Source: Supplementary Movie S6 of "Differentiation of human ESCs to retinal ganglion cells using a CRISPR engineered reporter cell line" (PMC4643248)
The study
The authors differentiate human embryonic stem cells towards retinal ganglion cells (RGCs) in adherent culture. Their H7-derived line, A81-H7, carries a membrane-targeted mCherry linked to the RGC marker gene BRN3B, so that mCherry+ cells can be collected by fluorescence-activated cell sorting and characterised. They also test small molecules, including forskolin, an activator of adenylate cyclase, during differentiation.

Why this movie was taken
It is a check of sorted cells from forskolin-treated cultures, for comparison with a similar movie of cells differentiated without it. Cultures received forskolin from day 1 to day 6 of differentiation, were sorted for mCherry on day 38, and were kept 7 more days before imaging. Cells were loaded with Fluo-4AM (green, brighter when intracellular calcium rises); mCherry is not shown. Single panel, 10x objective, EVOS microscope, one image every 3 s, no exogenous stimulus. No clock or scale bar is seen in the first and last frames.

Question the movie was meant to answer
Does intracellular calcium change over time in these unstimulated cells, and if so, in which cells and how?

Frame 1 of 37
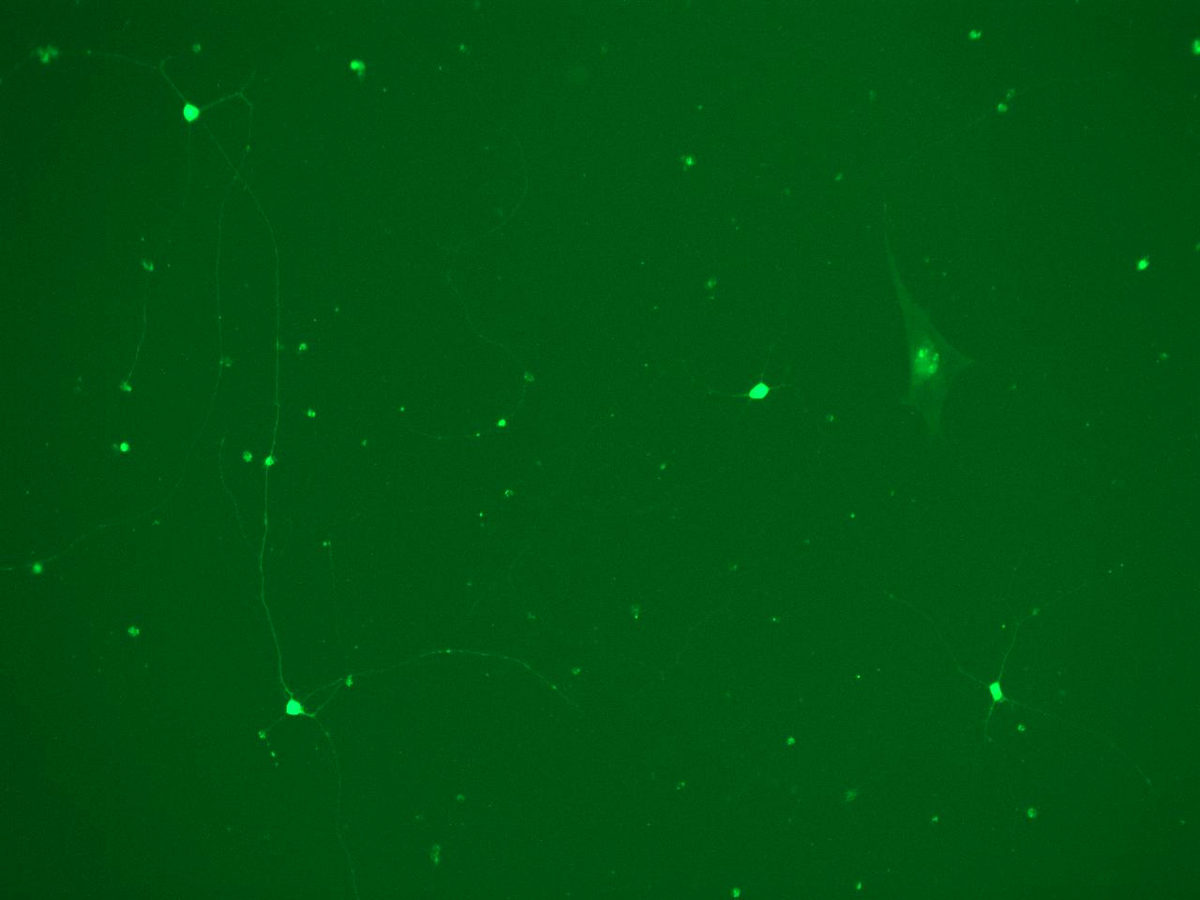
These are sparse human neurons, probably RGC-like, a week after sorting for the BRN3B-linked mCherry reporter; because mCherry is not shown, the identity of each cell is inferred from the sort and its shape. Four compact, strongly Fluo-4-loaded somata extend thin neurites, and one long process runs between the two neurons on the left, suggesting contact but not proving a synapse. A large, flat, spread cell beside the central neuron looks non-neuronal, perhaps a contaminating glia-like or progenitor cell; its dye is faint except for clumps around the nucleus, possibly dye trapped in organelles. Many of the small, process-free bodies are probably dead cells or fragments.

Neurons normally hold cytosolic calcium near 100 nM by pumping it out or into the ER. Spikes admit it through voltage-gated channels, while receptors can release it from stores. With no stimulus, the movie asks whether these cells generate such rises themselves. Sampling every 3 s could reveal bursts or slow store-driven waves but would miss or blur single spikes.

This frame gives only a starting level. The somata are bright partly because they are thick and well loaded, so brightness alone does not mean high calcium; retained dye does suggest intact membranes. Forskolin ended weeks earlier, so any effect now would be developmental rather than acute cAMP signalling.

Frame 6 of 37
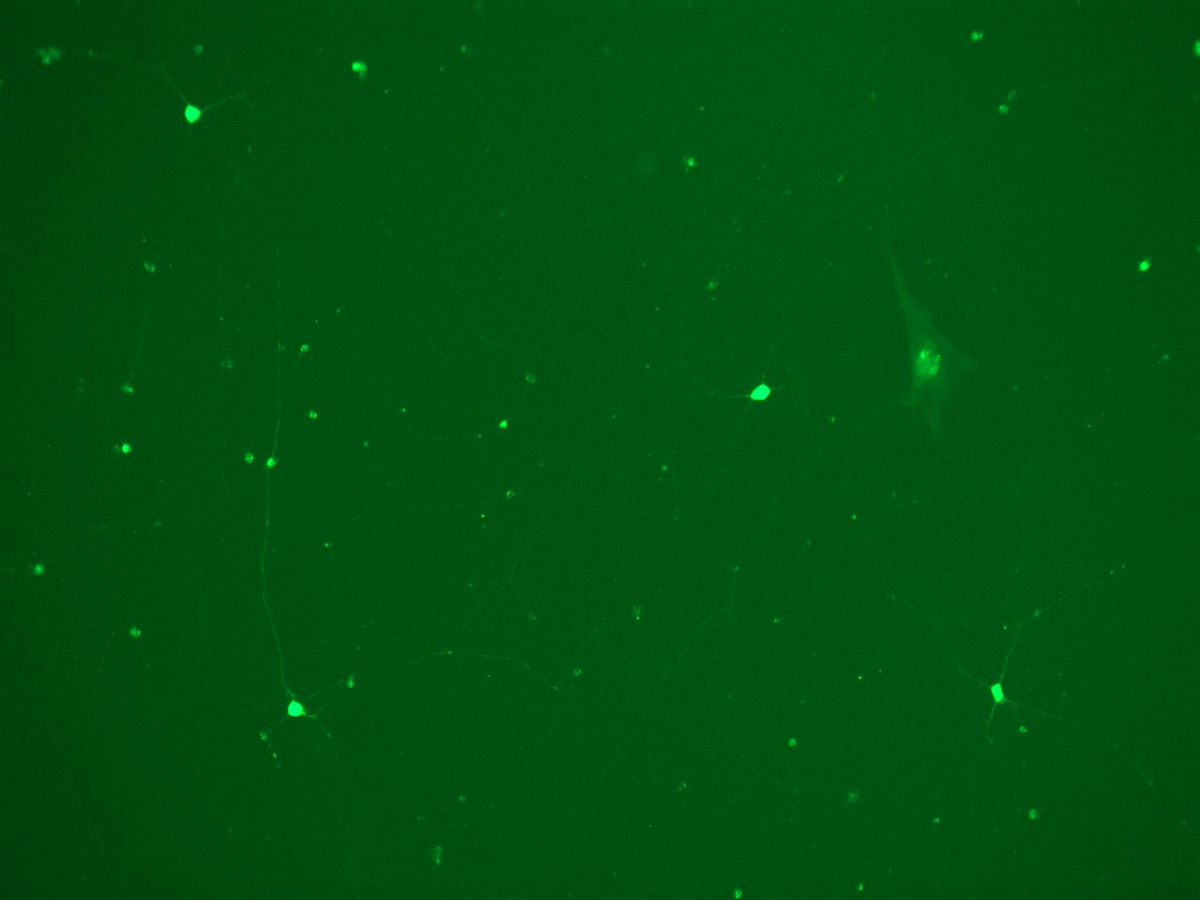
The central neuron fires a spontaneous calcium transient. About 3 s into this interval its whole branching arbor, barely visible before, brightens at once, then fades over the next several seconds, leaving only faint segments now. Such a fast, arbor-wide rise with a slower decay fits a spike or short burst opening voltage-gated calcium channels, followed by pumping and buffering, though nothing here tests the channels. Thin neurites show it best because their high surface-to-volume ratio amplifies calcium entry; the centres of the somata are near saturation, and only the dimmer soma rim brightens modestly with the arbor.

The process running between the two left neurons dims, brightens again at about 9 s and fades once more, and the lower neuron's other neurites rise and fall in the same frames. It does not peak with the central cell, so there is no sign of culture-wide synchrony. The upper-left neuron's branches do not share this rise: they only fade, as if clearing an earlier one. Both left cells were thus probably already elevated in the first frame. The right-hand neuron's upper branch brightens slightly from about 9 s, near the limit of detection. The flat cell stays steady, which argues against a focus or lamp artefact.

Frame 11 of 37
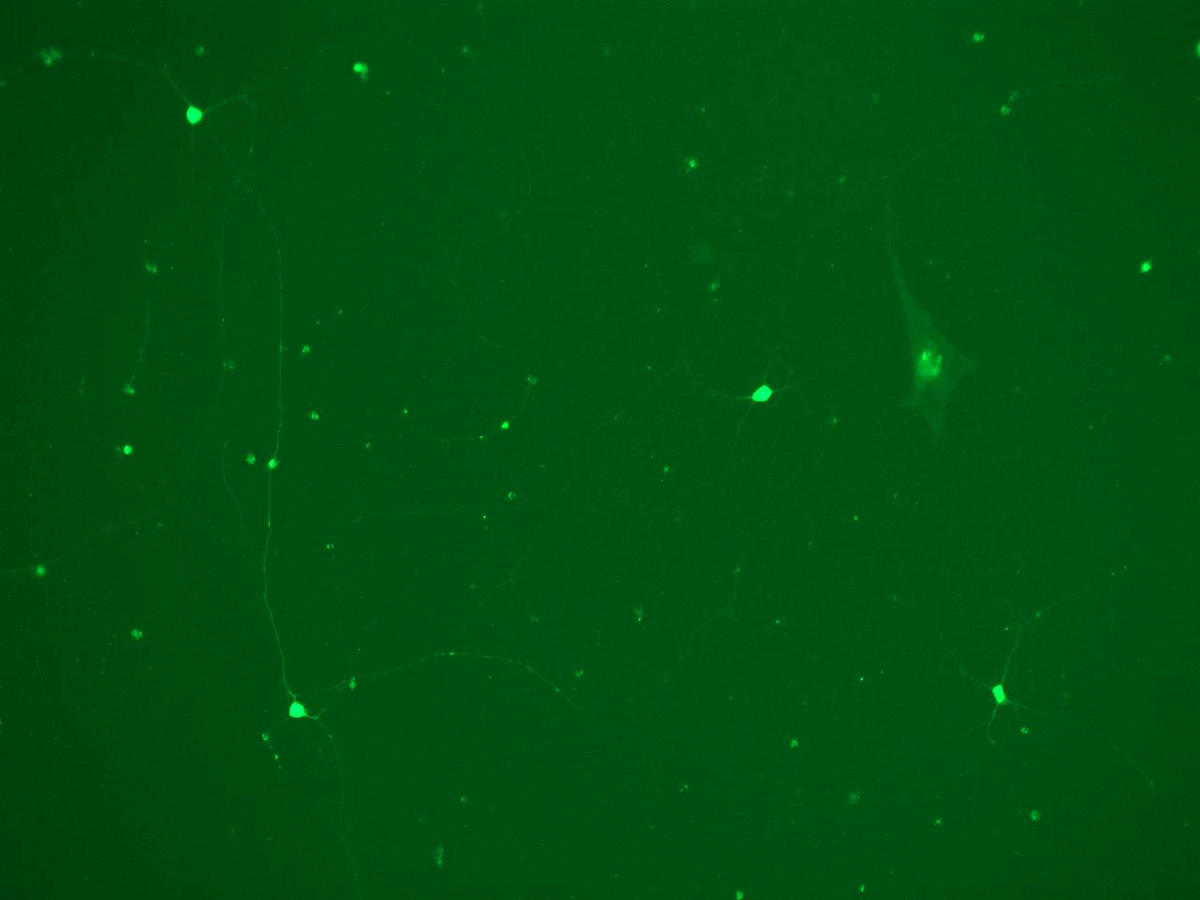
The central neuron generates a second spontaneous transient. Its whole arbor lights up about 9 s into the interval, is much fainter 3 s later and is nearly gone now. It is about 21 s after the first, which suggests recurrent bursting, although two events cannot establish a rhythm. The rapid decay suggests that it still clears calcium well.

The left neurons are active too, but not as one unit. The upper neuron's own branches brighten at about 3 s and again at about 12 s, while the long linking process stays dim. That process brightens only now, together with the lower neuron's other neurites, so it probably belongs to the lower cell. The lower cell's peak again follows the central cell's by about 6 s, far longer than a direct synaptic delay, so coincidence or separate pacing is as likely as coupling.

The right-hand neuron shows no clear transient, and the flat cell stays steady.

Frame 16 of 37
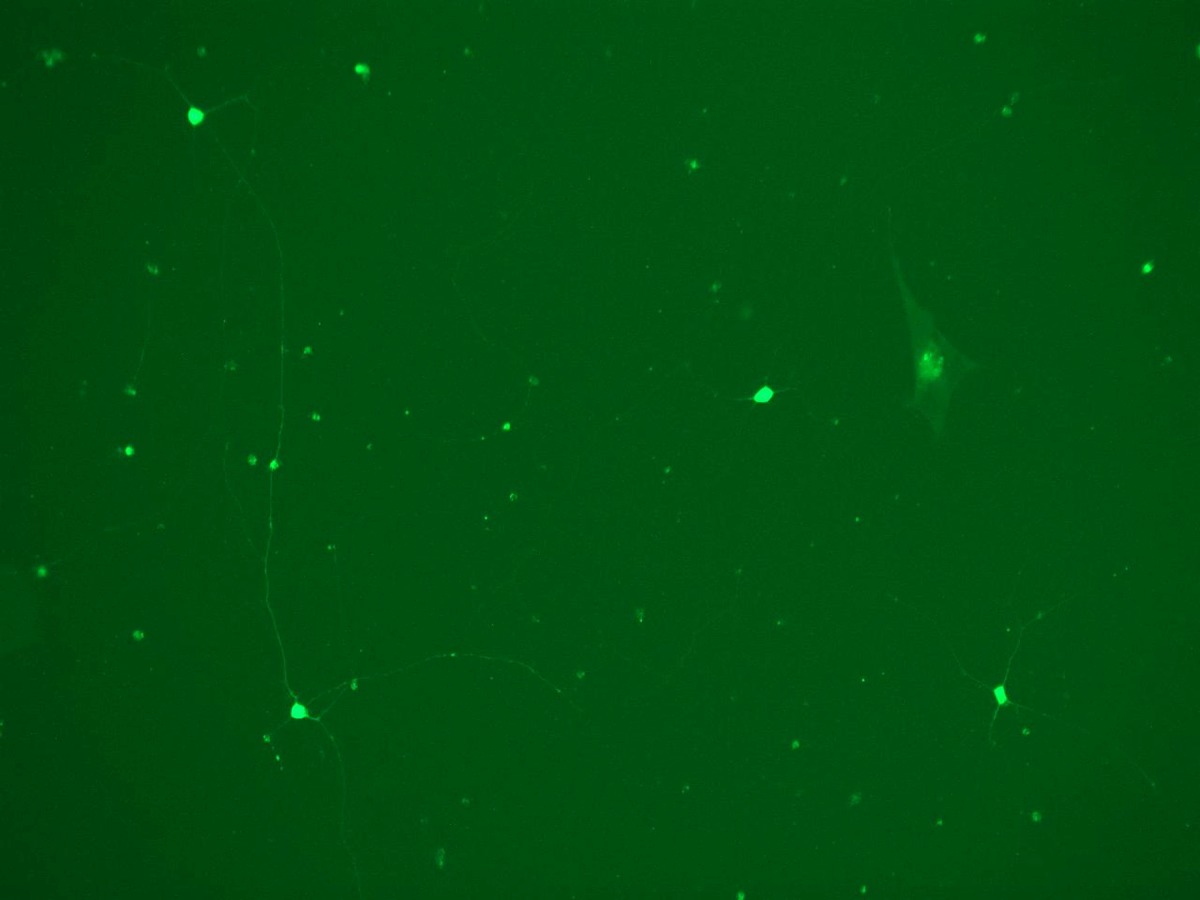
The lower-left neuron produces another spontaneous calcium transient. The rise seen in the previous frame decays gradually, leaving its neurites dim by about 9 to 12 s, and then the long linking process and the side branches brighten together again in this frame. This repeat comes about 15 s after the last, against roughly 21 s before, so the cell bursts irregularly. Its slow decay and sudden rise still fit brief calcium entry followed by pumping, although store release is not excluded.

The central neuron has no arbor-wide transient this time, even about 21 s after its last one. The lower cell therefore does not need a central burst to fire, which weakens the idea that one drives the other; intrinsic excitability is the simpler guess, though unseen inputs remain possible.

The upper neuron fires early in this interval: its own branches brighten at about 3 s while the linking process is fading, then clear over the following 10 s or so. They are dim now while the linking process is bright along its length, further support that the link belongs to the lower cell. The right-hand neuron shows only slight, uneven neurite changes, and the flat cell stays steady.

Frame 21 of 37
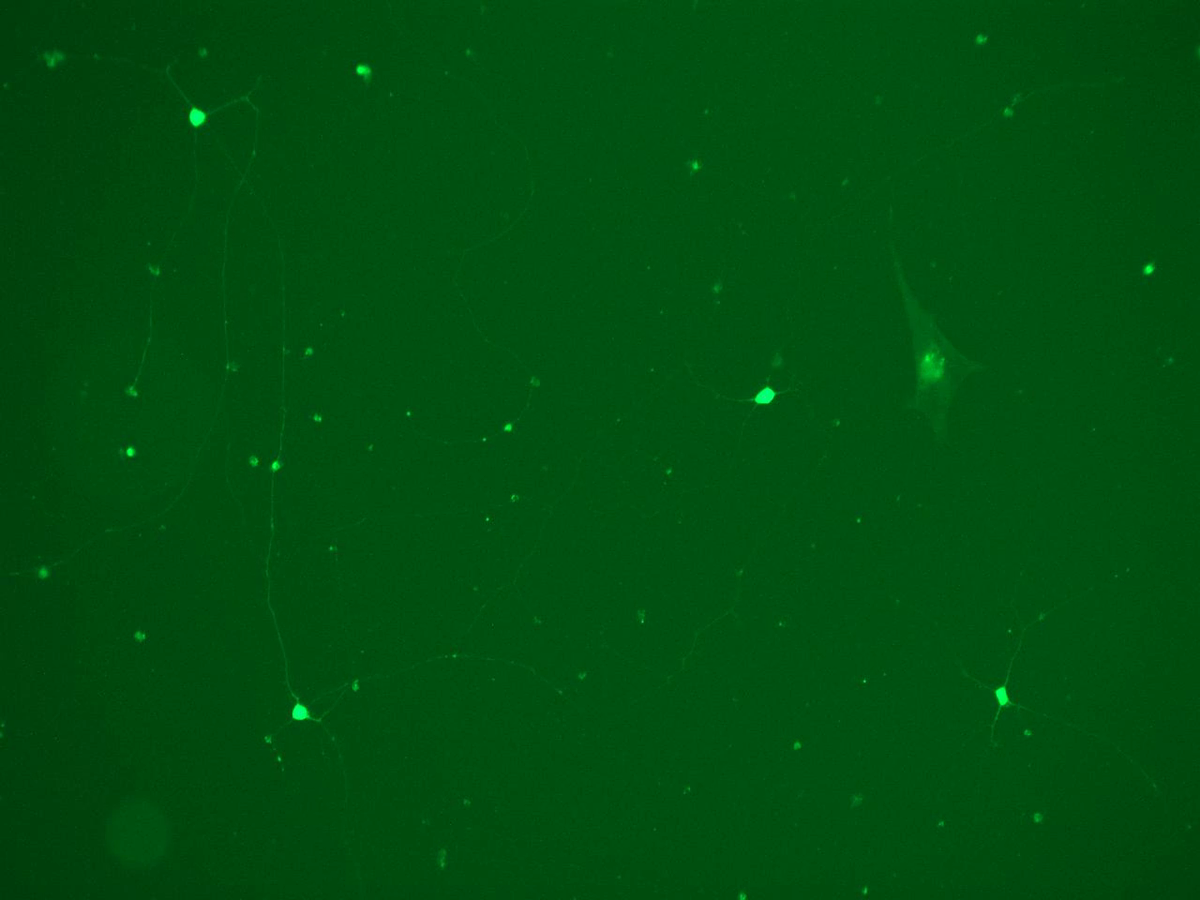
The central neuron fires a third spontaneous transient: its arbor lights up about 12 s into the interval, out to far branches that are otherwise almost invisible, and only faint segments remain 3 s later. This comes about 33 s after the second, compared with 21 s between the first two, so the cell bursts irregularly rather than like a clock.

The upper-left neuron is on a faster schedule. Its branches brighten at about 9 s, dim, and brighten again now, lighting a long, thin process that runs beside the linking one and then curves away. This second process appears to be the upper cell's own, probably its axon, and supports assigning the link to the lower cell, whose neurites fade after their last peak and at most partly recover.

Different intervals in each cell fit independent excitability, perhaps set by each cell's channels, though weak coupling is not excluded. The right-hand neuron again shows no clear transient. The flat cell stays steady even as neurites near it brighten.

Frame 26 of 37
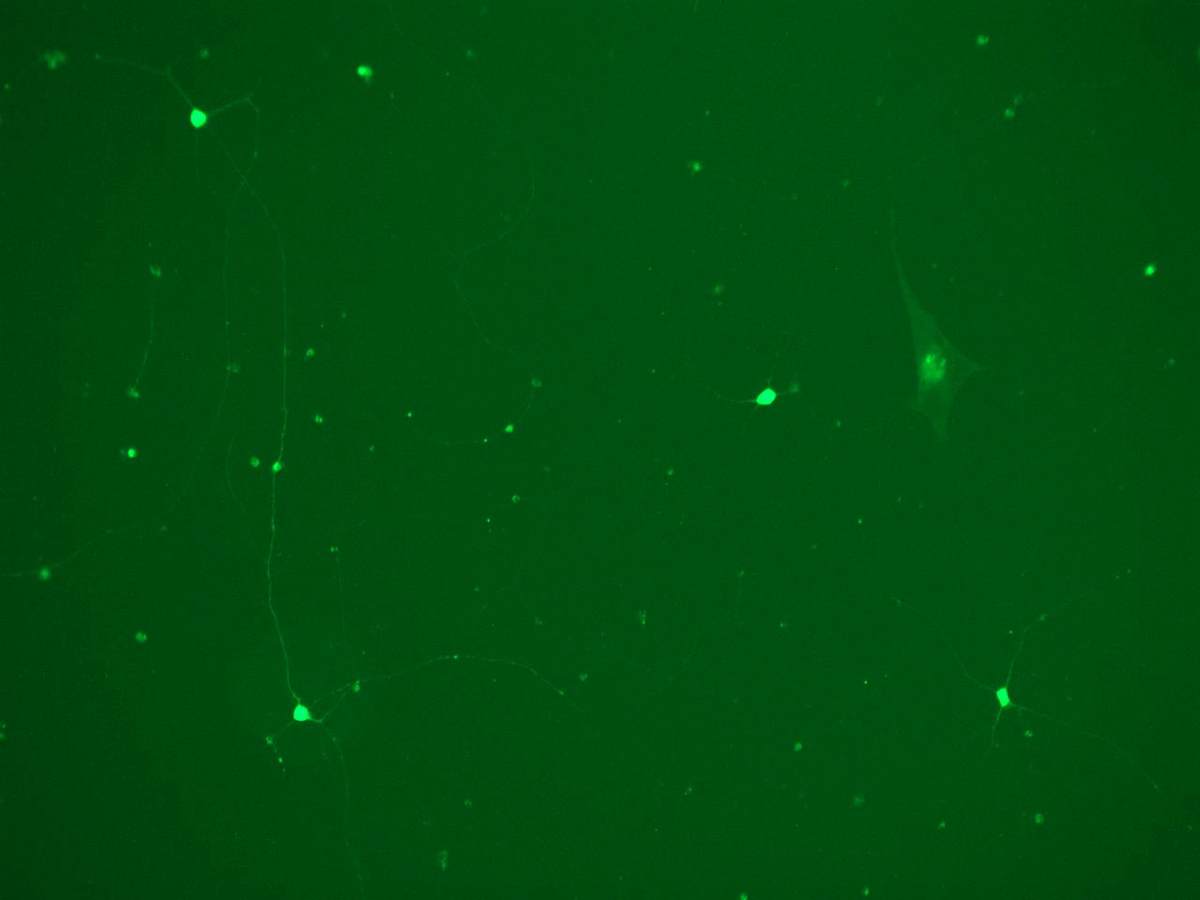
The lower-left neuron is active again, now with two rises close together. Its neurites and the long linking process brighten at about 6 s, ease slightly, then brighten again at about 12 s and remain bright now, from the soma nearly to the upper neuron. Since the second rise begins before the first has cleared, calcium is probably building up over closely spaced bursts, although store release could also prolong it. A blurred floating object drifts over this soma, but it cannot explain brightening so far along the process.

The upper-left neuron's own long process fades, returns modestly at about 9 s and is visible again now. The two left cells are thus both active at this moment but did not rise in step, which favours separate pacing over tight coupling.

The central neuron stays quiet, about 18 s after its last transient, shorter than either of its earlier intervals. The right-hand neuron shows only slight neurite changes, and the flat cell stays steady.

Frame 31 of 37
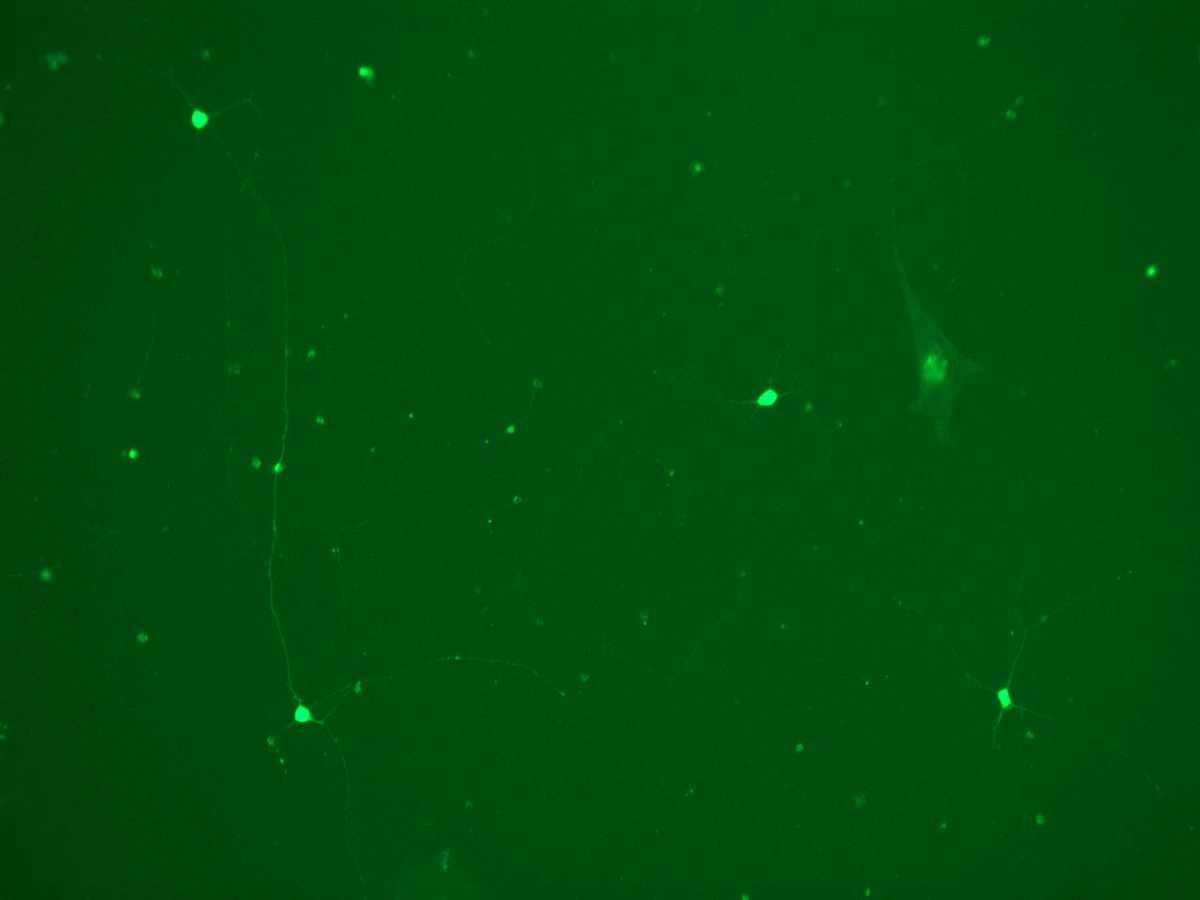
The central, lower-left and upper-left neurons all brighten about 9 s into this interval, the first time rises in all three fall in one frame. The central cell's distant branches reappear faintly and then fade to the few segments visible now. This looks like a fourth, weaker transient, about 27 s after the third, so its intervals remain irregular. The lower-left cell, still elevated from before, brightens only modestly, dips 3 s later, then recovers along the linking process and side branches. Repeated entry before full clearance would explain this lingering signal. The upper-left cell's branches and thin process rise and then fade within about 3 s.

One coincidence of modest rises at 3 s sampling cannot separate chance from weak coupling, and earlier transients in these cells mostly did not match. By now the upper-left neuron's own process and branches are dim even as the link stays lit, so the two left cells part company again.

The right-hand neuron's upper branch is now traceable farther out, hinting at a modest calcium rise rather than a clear transient. The flat cell stays steady.

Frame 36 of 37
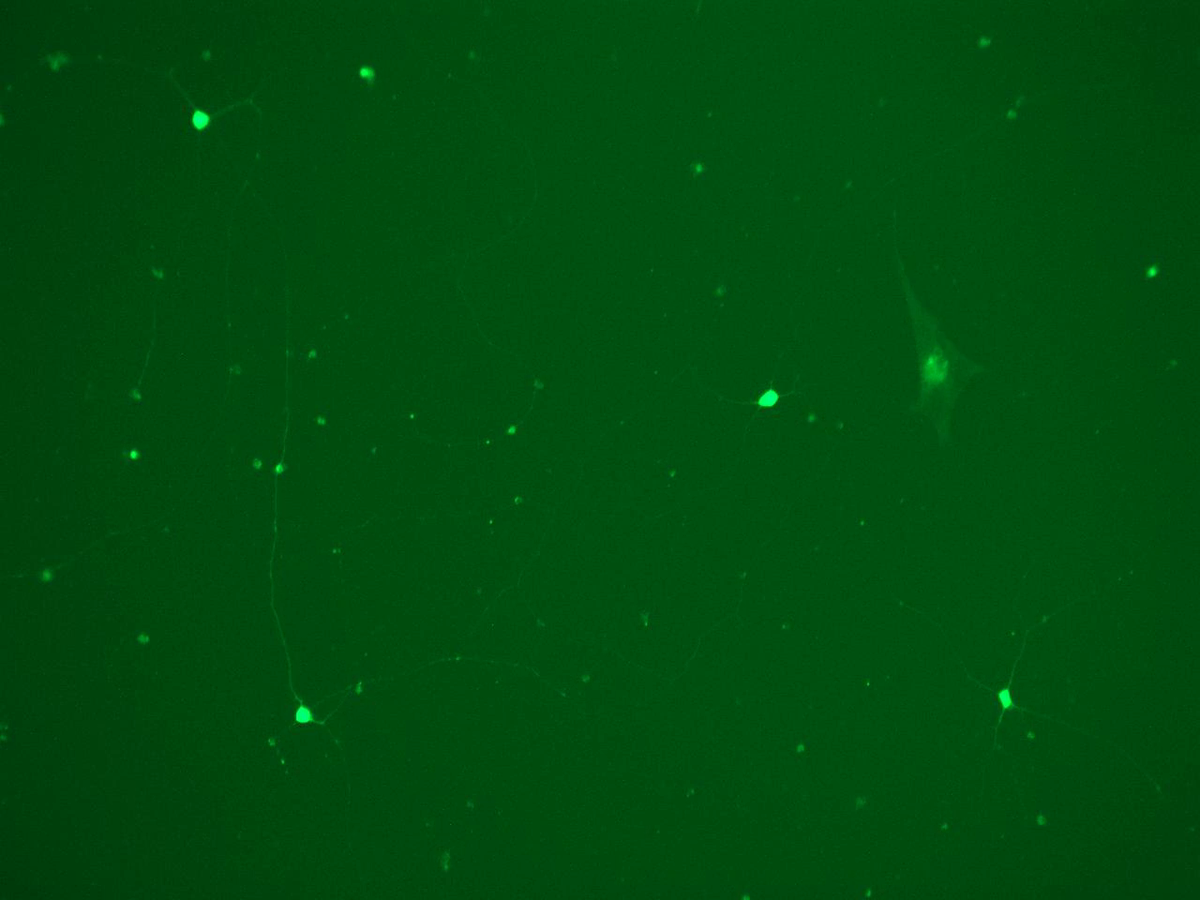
The central neuron fires again, strongly this time: its arbor lights up about 3 s into the interval, out to far branches, and is mostly faded 6 s later. This comes only about 9 s after the weaker fourth event, the shortest gap so far. The pair may therefore be a small burst followed by a larger one, and the cell evidently needs no long recovery between rises. Some distant segments are faintly traceable now, from either incomplete clearance or a small new rise.

The lower-left neuron dims slightly, brightens again at about 6 s, then clears steadily along the linking process and side branches. This ends its prolonged elevation, so calcium extrusion still works once entry slackens. Its peak follows the central cell's by about 3 s, against about 6 s in early events, so any coupling remains unproven.

The upper-left neuron rises in the same frame as the lower one, at about 6 s, lighting its branches and thin process. It then brightens modestly again at about 12 s while the link goes on fading. The two left cells can therefore coincide and separate within seconds. The right-hand neuron still has no clear transient, and the flat cell stays steady.

